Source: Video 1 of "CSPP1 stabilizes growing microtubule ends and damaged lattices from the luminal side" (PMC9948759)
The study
The authors purify CSPP1, a protein mutated in the ciliopathy Joubert syndrome, and add it to microtubules assembled from purified tubulin on glass, to learn what it does to microtubule dynamics. They also examine it in cultured cells.

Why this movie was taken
It is part of the basic description of the long isoform, CSPP-L. No cells are present. A stabilized GMPCPP seed, containing rhodamine-tubulin, is fixed to a coverslip. The solution holds 15 µM pig brain tubulin (3% rhodamine-labelled) and 10 nM GFP-CSPP-L made in human HEK293T cells. Magenta is tubulin (seed and any new lattice); green is GFP-CSPP-L; overlap looks white. Single panel, TIRF microscopy at 30°C, the two colours taken one after the other, 2 s per frame for 10 min; the clock shows min:s. Labels mark the minus end (left) and the plus end (right). Scale bar 3 µm.

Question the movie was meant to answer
How do the two microtubule ends behave over time in the presence of CSPP-L, and where and when does CSPP-L appear on the microtubule?

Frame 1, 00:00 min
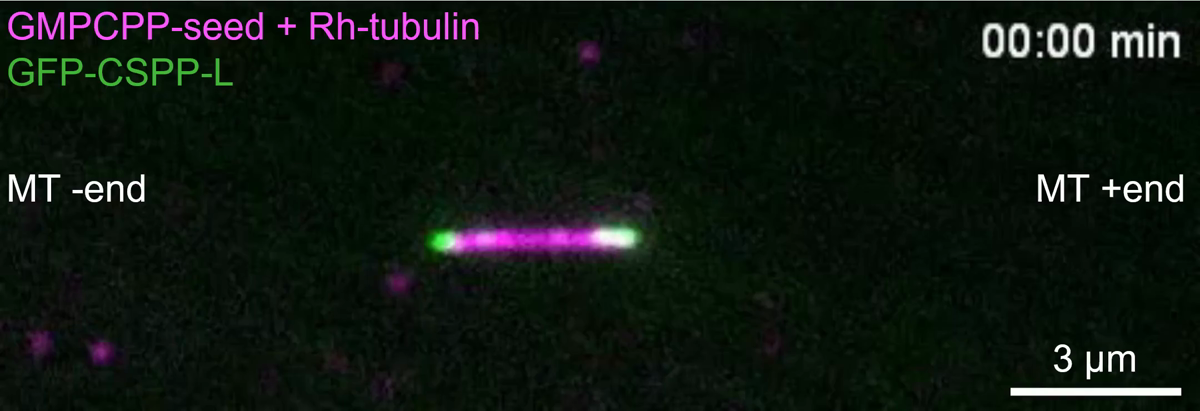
Microtubules are hollow polymers of αβ-tubulin that grow by adding GTP-tubulin at their ends, faster at the plus end than at the minus end. GTP hydrolysis follows incorporation, so the lattice behind the growing end becomes GDP-tubulin. When the protective GTP cap is lost, the end undergoes catastrophe and shrinks until it is rescued or reaches a stable region. Here that region is the GMPCPP seed, whose nucleotide hydrolyses very slowly, so it serves as a durable template for both ends. At 15 µM tubulin, both ends would normally be able to elongate and undergo catastrophe. With no cells or other added regulators, the experiment asks how 10 nM CSPP-L alters this cycle, and whether it binds everywhere or only at particular sites and moments.

The microtubule is now short, about 3.5 µm, with no long dynamic extension at either end. CSPP-L is already concentrated at both ends: a compact spot at the minus end, where tubulin signal is weak, and a longer stretch, just under 1 µm, near the plus end. The minus-end spot probably reaches onto short, sparsely labelled new lattice. The plus-end stretch overlies tubulin as bright as the middle, so it may sit on the seed itself. Most of the middle carries little CSPP-L, apart from two small foci about 0.7 µm inward from each end zone, the minus-side one about half as bright as the zones and the plus-side one fainter. CSPP-L therefore favours the ends but can also find isolated sites inside the lattice, perhaps defects. One frame cannot tell whether either end is growing, shrinking or paused.

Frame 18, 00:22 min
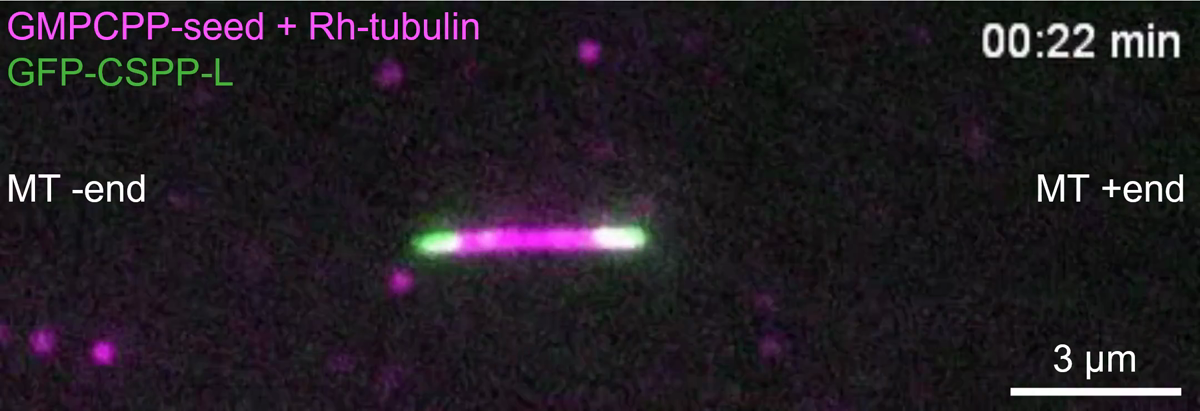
Both ends are growing slowly, and neither shows a catastrophe. The minus end has steadily added about 0.25–0.3 µm in 22 s (roughly 0.7–0.8 µm/min). The plus end has gained only 0.1–0.15 µm, close to the resolution limit, so it is barely elongating or nearly paused. This reverses the usual order, in which the plus end outpaces the minus end, and suggests that something is restraining plus-end growth. CSPP-L is the obvious candidate, though this movie has no CSPP-L-free control.

CSPP-L does not travel with the tips as a comet, as EB proteins do. Its inner boundaries stay roughly fixed while its zones lengthen outward, most clearly at the minus end, where the compact spot has become a longer stretch that also contains tubulin. CSPP-L therefore probably stays on, or keeps binding to, lattice built near the ends, while the central seed remains sparsely decorated. The minus-end spot seen earlier now looks like the start of a growing extension.

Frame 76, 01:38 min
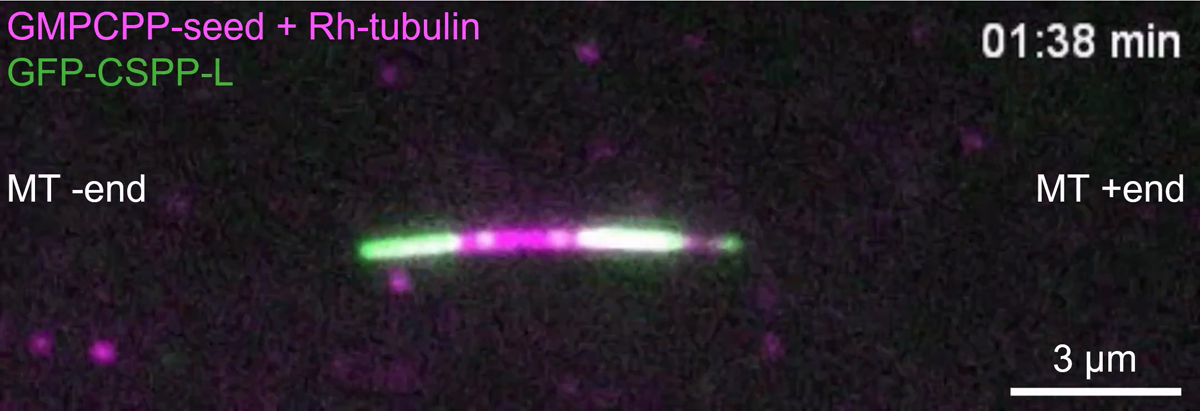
The plus end has switched from restrained to fast growth. Until about 01:12 it crept at roughly 0.6 µm/min, with CSPP-L filling the added lattice; it then gained about 1.1 µm by 01:38, near 2.5 µm/min. This fast-grown stretch carries faint tubulin and little CSPP-L, so new lattice alone is not enough to recruit it. CSPP-L probably needs a feature more common at slow or faltering ends, such as an irregular or open sheath. The new CSPP-L spot at the tip may mark such a change, though whether growth slows there is not yet visible. The dense zone left behind holds its place, so CSPP-L is retained rather than tracking the tip.

The minus end added about 1 µm, all densely decorated, while slowing from about 1.1 to 0.45 µm/min. Neither end underwent a visible catastrophe.

Older lattice also gains CSPP-L. The plus-side zone spread about 0.3 µm inward by 01:20, and the two foci inside the seed brightened in place, the plus-side one nearly threefold. Neither focus touches a growing end, so CSPP-L either travels along the microtubule or enters at sites within the lattice.

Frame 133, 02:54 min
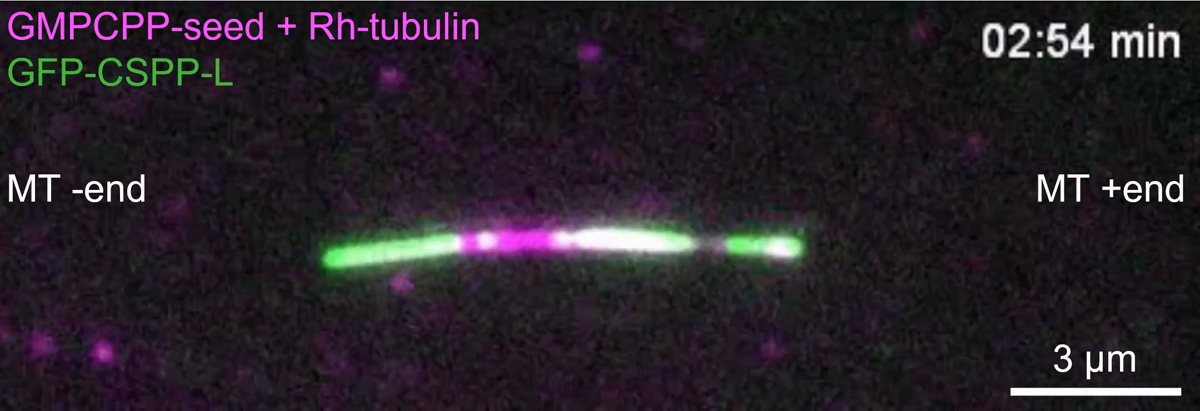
The plus end has gone from fast growth to a pause, and then to slow growth, without a visible catastrophe. It added about 0.8 µm by 02:04 (near 1.9 µm/min), barely advanced until 02:40, then gained about 0.2 µm by 02:54. CSPP-L built up first: the tip spot seen at 01:38 was a dense patch by 01:46. Yet the tip grew on past that patch at about 2 µm/min, leaving its very end poorer in CSPP-L at 01:56–02:00, and CSPP-L was dense there again only as growth stopped at about 02:02. Local accumulation probably helps slow the end and holds it in a state that neither elongates efficiently nor depolymerizes, but its arrival is not an immediate brake. A random stall cannot be excluded.

That order weakens the earlier idea that CSPP-L needs a slow end; a transient structural change at a growing tip would also fit.

The roughly 0.6 µm of sparsely decorated lattice between the two plus-side zones has not filled in, so CSPP-L probably gets access mainly near ends, perhaps reaching luminal sites through an open tip, and is then retained. The two seed foci are exceptions: far from any tip, they are now almost as bright as the end zones, probably marking defects or other entry sites. The minus end added about 0.6 µm at a steady 0.5 µm/min, decorated throughout.

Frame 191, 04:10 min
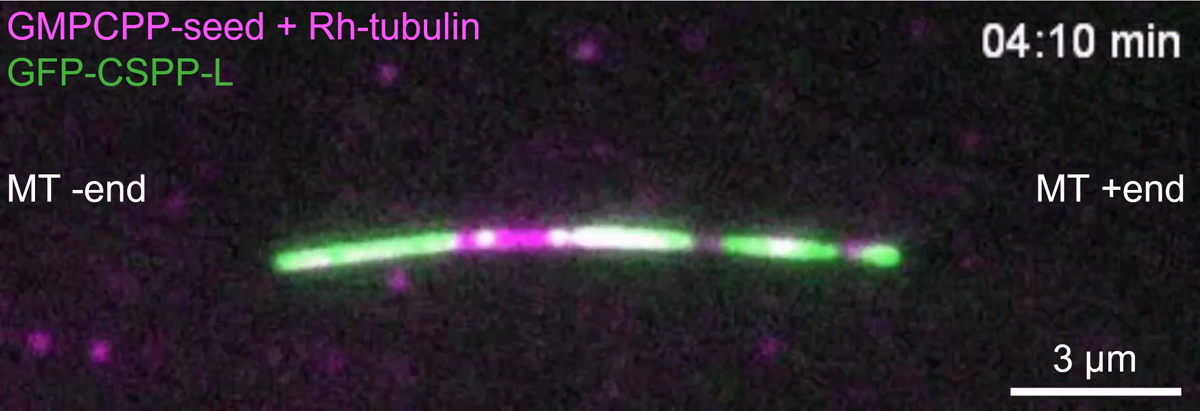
The plus end repeats its cycle: restrained growth, escape, then slowing as CSPP-L accumulates. It crept until about 03:18, grew roughly 0.4 µm by 03:32 with CSPP-L filling the new lattice, then gained about 0.7 µm by 03:44 (near 3.5 µm/min), leaving lattice with little CSPP-L. Growth then dropped abruptly to about 1 µm/min while CSPP-L at the tip was still faint; the tip became densely decorated only between 03:52 and 04:00. Here the slowdown does not wait for dense CSPP-L. Either a few molecules are enough to restrain the tip, or the tip faltered first and CSPP-L then bound it. The brief sideways mismatch of tubulin and CSPP-L probably reflects a wobbling tip imaged one colour at a time.

The previous patch stayed behind, so restraint probably depends on CSPP-L near the growing tip and is reversible. Both sparse gaps remain, supporting access near ends followed by retention.

The minus end added about 0.85 µm, all decorated, accelerating from about 0.5 to 1 µm/min after 03:44. Dense decoration therefore does not by itself fix growth rate; tip structure or local CSPP-L occupancy probably matters.

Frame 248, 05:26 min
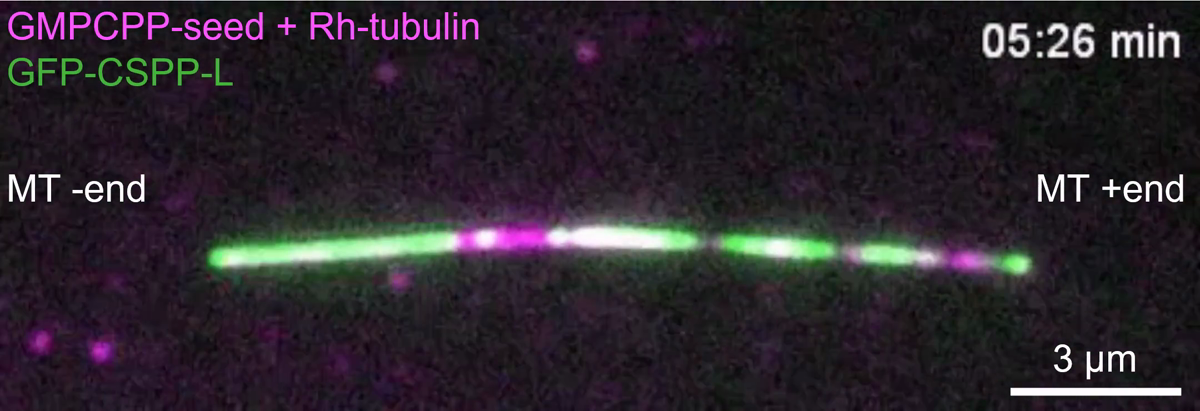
The plus end escapes for a third time and is then checked sharply. It crept at about 0.4 µm/min under its CSPP-L patch until 04:34, accelerated to about 2 and then 3 µm/min, kept that pace until about 05:18, and had almost stopped by 05:20, without visible catastrophe. CSPP-L was absent from the tip at 05:00 and faint at 05:10–05:14 while growth was still fast; it became compact and bright at 05:18–05:20, just as growth halted. Faint accumulation therefore precedes restraint by several seconds and dense accumulation coincides with it, although CSPP-L could be recognizing a tip that is already failing.

CSPP-L decoration thinned as the end accelerated, then left about 1 µm of sparsely decorated lattice. Tubulin is bright there, probably through chance clustering of labelled dimers, so its brightness is a poor guide to lattice structure. One tubulin speckle stayed fixed as the tip moved beyond it, confirming growth by end addition.

The older gaps persist, although the oldest has narrowed slightly. The minus end added about 1.1 µm at roughly 0.9 µm/min, decorated throughout.

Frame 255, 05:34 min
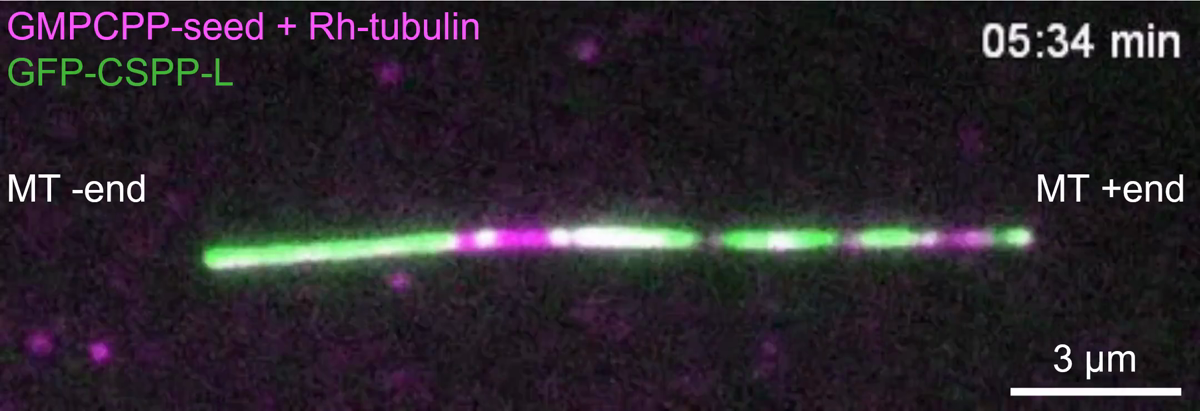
The plus end stays almost stopped beneath its new CSPP-L patch. It advanced by less than 0.1 µm in 8 s, within measurement error, as it has since about 05:20, when its fast growth of nearly 3 µm/min ended; it did not shrink. This third slowdown under a bright CSPP-L spot strengthens the link between local accumulation and restraint. CSPP-L probably holds the tip in a state that neither elongates well nor undergoes catastrophe, although about 14 s is too short to call a lasting pause.

The tubulin and CSPP-L signals separated sideways toward the tip at 05:30–05:32, then overlapped again by 05:34. Because the colours are taken in turn, this is probably the free plus-side extension swinging, not the lattice splitting. While separated, tubulin reached as far out as CSPP-L, so the patch sits on polymer.

The sparse gaps remain. The fully decorated minus end gained about 0.1 µm, consistent with its earlier 0.9 µm/min.

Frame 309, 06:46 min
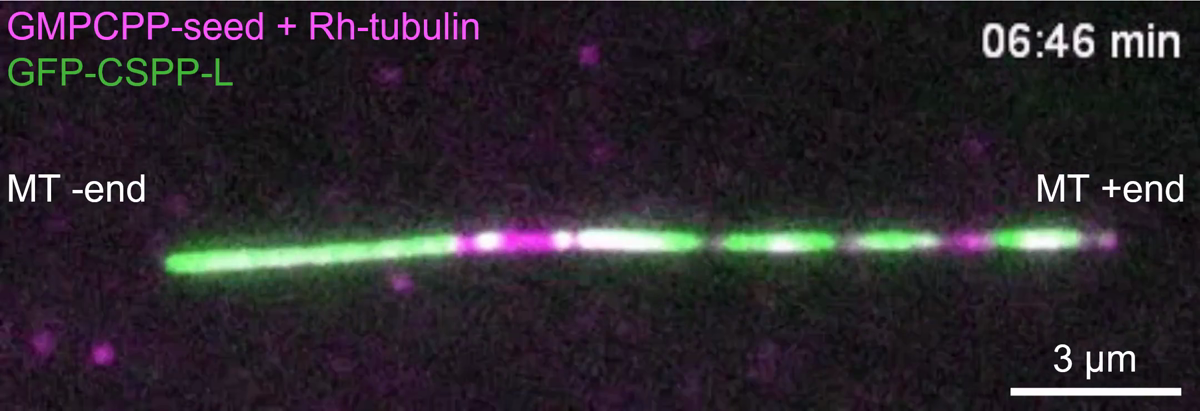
The plus end escapes restraint for a fourth time, after a real but brief pause. It added only about 0.15 µm by 05:58, then grew at roughly 1 µm/min until 06:22, 1.7 µm/min to 06:34 and nearly 3 µm/min by 06:46, with no visible shrinkage. CSPP-L filled the new lattice while growth was slow to moderate, extending the compact tip patch to about 1.5 µm. The final 0.5–0.6 µm, added fastest, carries tubulin but little CSPP-L.

Release was therefore gradual, and CSPP-L density near the plus tip again fell as growth accelerated. Probably the growing tip outruns CSPP-L binding, or closes into a regular tube that offers fewer entry sites. Lattice decoration behind the tip evidently does not hold it back.

The older sparse gaps persist. The minus end added about 0.7 µm, rising from roughly 0.4 to 0.7 µm/min, and stayed decorated throughout. Its slower growth may give CSPP-L continuous access.

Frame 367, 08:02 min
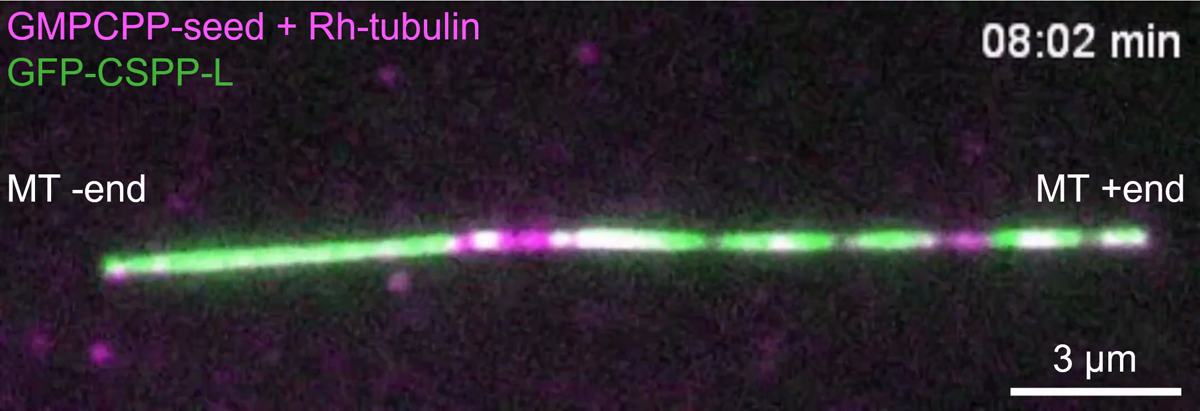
The plus end falls back into restraint while the minus end keeps growing. Fast growth broke off at about 06:48, just as CSPP-L began to gather at the tip, and the end gained less than 0.1 µm until 06:54. It then recovered to about 1.5 µm/min from 06:58 to 07:10 with CSPP-L already at the tip, before dropping to about 0.5 µm/min by 07:48. CSPP-L arrival therefore coincides with the first slowdown, so the order does not separate cause from recognition of a stalled tip, and a recently decorated tip can still grow moderately fast. Restraint probably deepens as more CSPP-L accumulates. By 08:02 the tip had drawn back roughly 0.1 µm, close to measurement error. At most the end lost a short piece under its CSPP-L patch; catastrophe did not run on. A new sparse gap of about 0.3 µm marks the last escape.

The minus end added about 1.1 µm, mostly at 0.7–1.1 µm/min, but this new lattice is more thinly decorated than the lattice behind it. Earlier minus-end lattice grown about as fast was densely decorated, so speed alone does not set CSPP-L density, weakening my suggestion that slower growth ensures access. Chance variation in binding or tip structure probably contributes.

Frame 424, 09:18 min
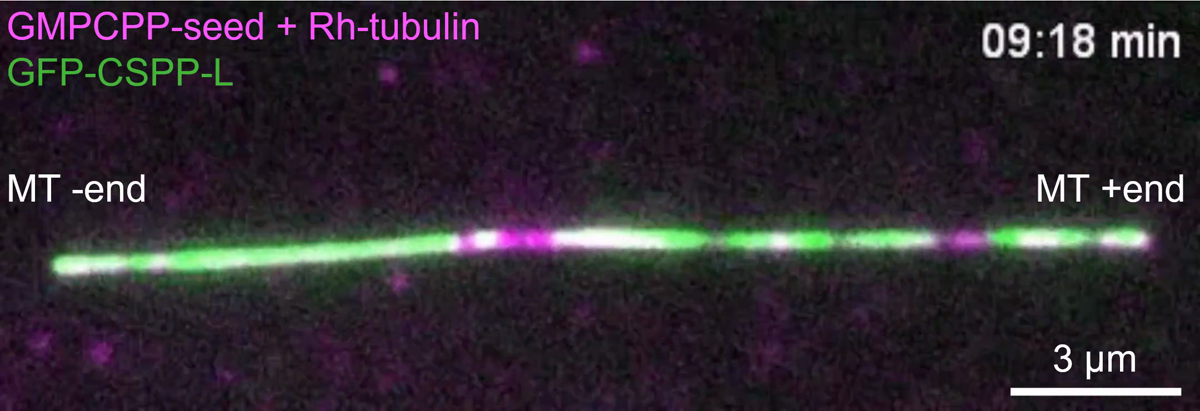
The plus end is now in its longest pause, while the minus end keeps growing. Under its CSPP-L patch, the plus tip changed by less than 0.1 µm in 76 s, within error, so the small retreat noted at 08:02 was at most a minor, self-limited loss. In tubulin alone, an end that stops growing normally loses its GTP cap within seconds and undergoes catastrophe; other work at this tubulin concentration counted no pauses in tubulin alone but many with 10 nM CSPP1 (PMC12170345). Surviving this long suggests that CSPP-L stabilizes the tip itself, probably by bracing the lattice just behind it. Tubulin is not limiting, because the minus end adds it from the same solution.

The minus end gained about 0.9 µm, at roughly 1 µm/min until 08:28 and then nearer 0.5 µm/min. CSPP-L was thin on the faster-grown tip and became dense there by 09:06–09:18, so this end may show a milder form of the plus end's cycle.

The thinly decorated minus-side lattice and the widest plus-side gap, about 1 µm, have not filled in. The narrow gaps are closing: the oldest has shrunk from about 0.6 µm when it formed to near the resolution limit, and the newest is narrowing too. CSPP-L is therefore retained, but it also creeps slowly from patch edges or binds there cooperatively.

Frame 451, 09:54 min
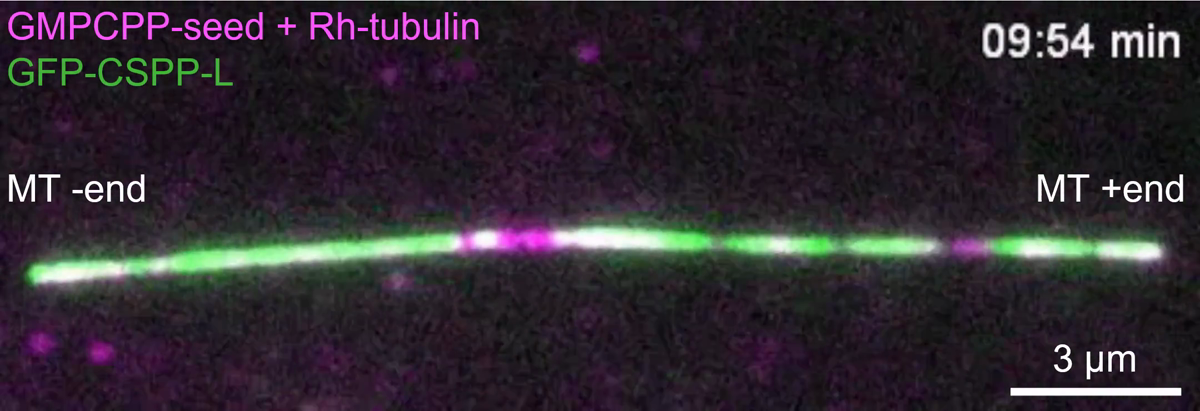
The plus end leaves its long pause by resuming slow growth, not by shrinking. It held until about 09:24, then crept forward roughly 0.25 µm by 09:54 (near 0.5 µm/min), with CSPP-L filling the added lattice right to the tip. The paused tip therefore remained able to accept tubulin, so CSPP-L does not cap it irreversibly. More likely it braces the lattice near the tip, preventing disassembly while allowing occasional slow addition. This resembles the crawl that preceded earlier escapes, but no fast phase has begun.

The minus end gained about 0.4 µm, averaging 0.7 µm/min, and remained decorated throughout. Both free extensions tilted relative to the central seed, probably through bending or swinging.

The newest plus-side gap has almost filled in, well behind a tip that has barely moved, whereas the widest gap still carries little CSPP-L. CSPP-L thus loads mainly near ends but can also close short gaps between patches, probably by slow spread or cooperative binding at their edges. No catastrophe has occurred at either end in nearly 10 minutes, although without a CSPP-L-free control the movie alone cannot measure how much CSPP-L contributes.

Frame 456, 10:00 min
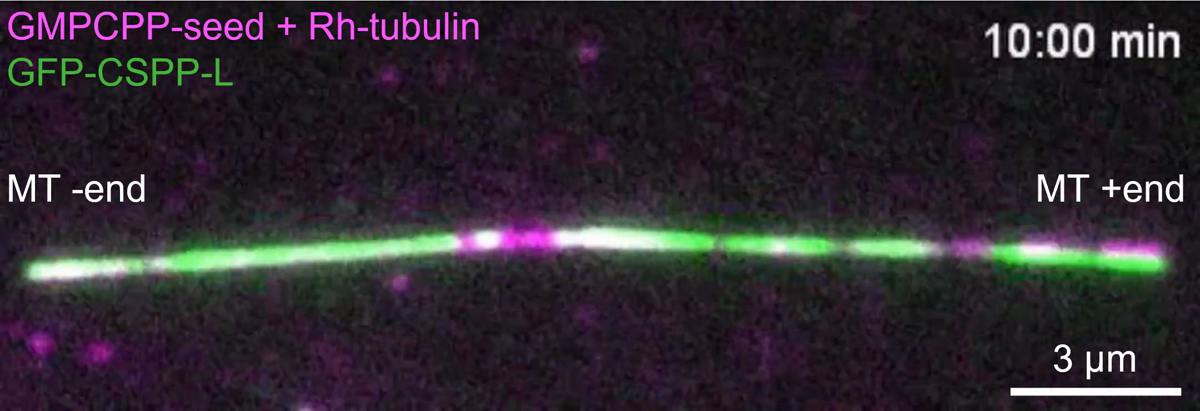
Neither end changes length measurably in these last 6 s. The plus and minus tips each move by about 0.05 µm or less, within error, which is compatible with their earlier slow growth but too little to prove it. The plus end therefore finishes the movie under its CSPP-L patch, with neither a new escape nor a catastrophe.

The free plus-side extension swings instead. CSPP-L is displaced to one side of tubulin at 09:58 and to the other at 10:00, most clearly toward the tip, while the two still overlap at the fixed seed. Because the colours are taken in turn, this fits thermal bending of an extension anchored only at its seed, and the reversal argues against CSPP-L sliding off or the lattice splitting. CSPP-L and tubulin still reach about equally far out.

The seed centre and the widest plus-side gap stay sparsely decorated. CSPP-L thus ends as retained patches, consistent with loading near ends, probably at slowing plus tips, though the movie cannot show whether it sits inside the tube.

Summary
Microtubules grow by adding GTP-tubulin at their ends and normally undergo catastrophe when they lose their GTP cap. Here a single microtubule elongated from about 3.7 to 20 µm in 10 min with 10 nM CSPP-L and no visible catastrophe. The minus end added about 7 µm at a fairly even pace, mostly 0.4–1.1 µm/min, and its new lattice was mostly densely decorated.

The plus end added about 9 µm in cycles. It crept or paused under CSPP-L, escaped at 2–3.5 µm/min (beginning around 01:12, 03:18, 04:34 and 06:30), left sparsely decorated lattice, then gathered CSPP-L and slowed again. Its longest pause ran from about 07:50 to 09:24, after which slow growth resumed. CSPP-L patches stayed behind as the tip moved on, so restraint depends on CSPP-L near the tip. CSPP-L probably braces the lattice just behind the tip, preventing disassembly while allowing slow addition.

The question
The movie answers this clearly as description, but only partly as mechanism. The plus end alternates between fast growth and CSPP-L-associated slowing or pausing; the minus end grows more steadily. CSPP-L starts at both ends and at two small foci inside the seed (00:00), appears at the plus end as successive retained patches (02:54, 05:34, 08:02), and covers most minus-end lattice (10:00). It does not track fast-growing tips.

The order of events does not settle cause. CSPP-L was dense about 15–20 s before the stop at 02:02, coincided with slowing at about 05:20 and 06:48, and was still faint when growth slowed at 03:44. This movie has no CSPP-L-free control, but in other work with 15 µM tubulin, tubulin alone gave no pauses and 10 nM CSPP1 gave many, with CSPP1 described as a luminal protein that prefers ends undergoing growth perturbations (PMC12170345). TIRF cannot show here whether CSPP-L lies inside the tube.

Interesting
1. Narrow gaps fill slowly while wide ones do not. The oldest shrank from about 0.6 µm (02:54) to 0.2 µm or less (10:00) and the newest had nearly filled, whereas the 1 µm gap stayed sparse. CSPP-L may creep along the lattice or bind cooperatively at patch edges. Moderate confidence; blur limits the widths. Test with photobleaching and single-molecule tracking.

2. The minus end is decorated almost continuously yet keeps growing, so similar decoration accompanies different behaviour at the two ends. Other work also found pausing less obvious at minus ends, because of their slower dynamics (PMC12170345). Confident in the pattern, not the cause. Vary tubulin concentration and image both tips by cryo-electron tomography.

3. Two fixed foci inside the seed, present from 00:00, brightened to nearly the level of the end zones by about 03:30, while the seed centre stayed sparse. The apparent inward spread of the plus-side zone was partly the filling of one of these foci. They are probably lattice defects, which fits another movie of this study in which CSPP-L gathers where a laser has damaged microtubules in cells. Confident in the foci, not the cause. Compare intact and deliberately damaged seeds.

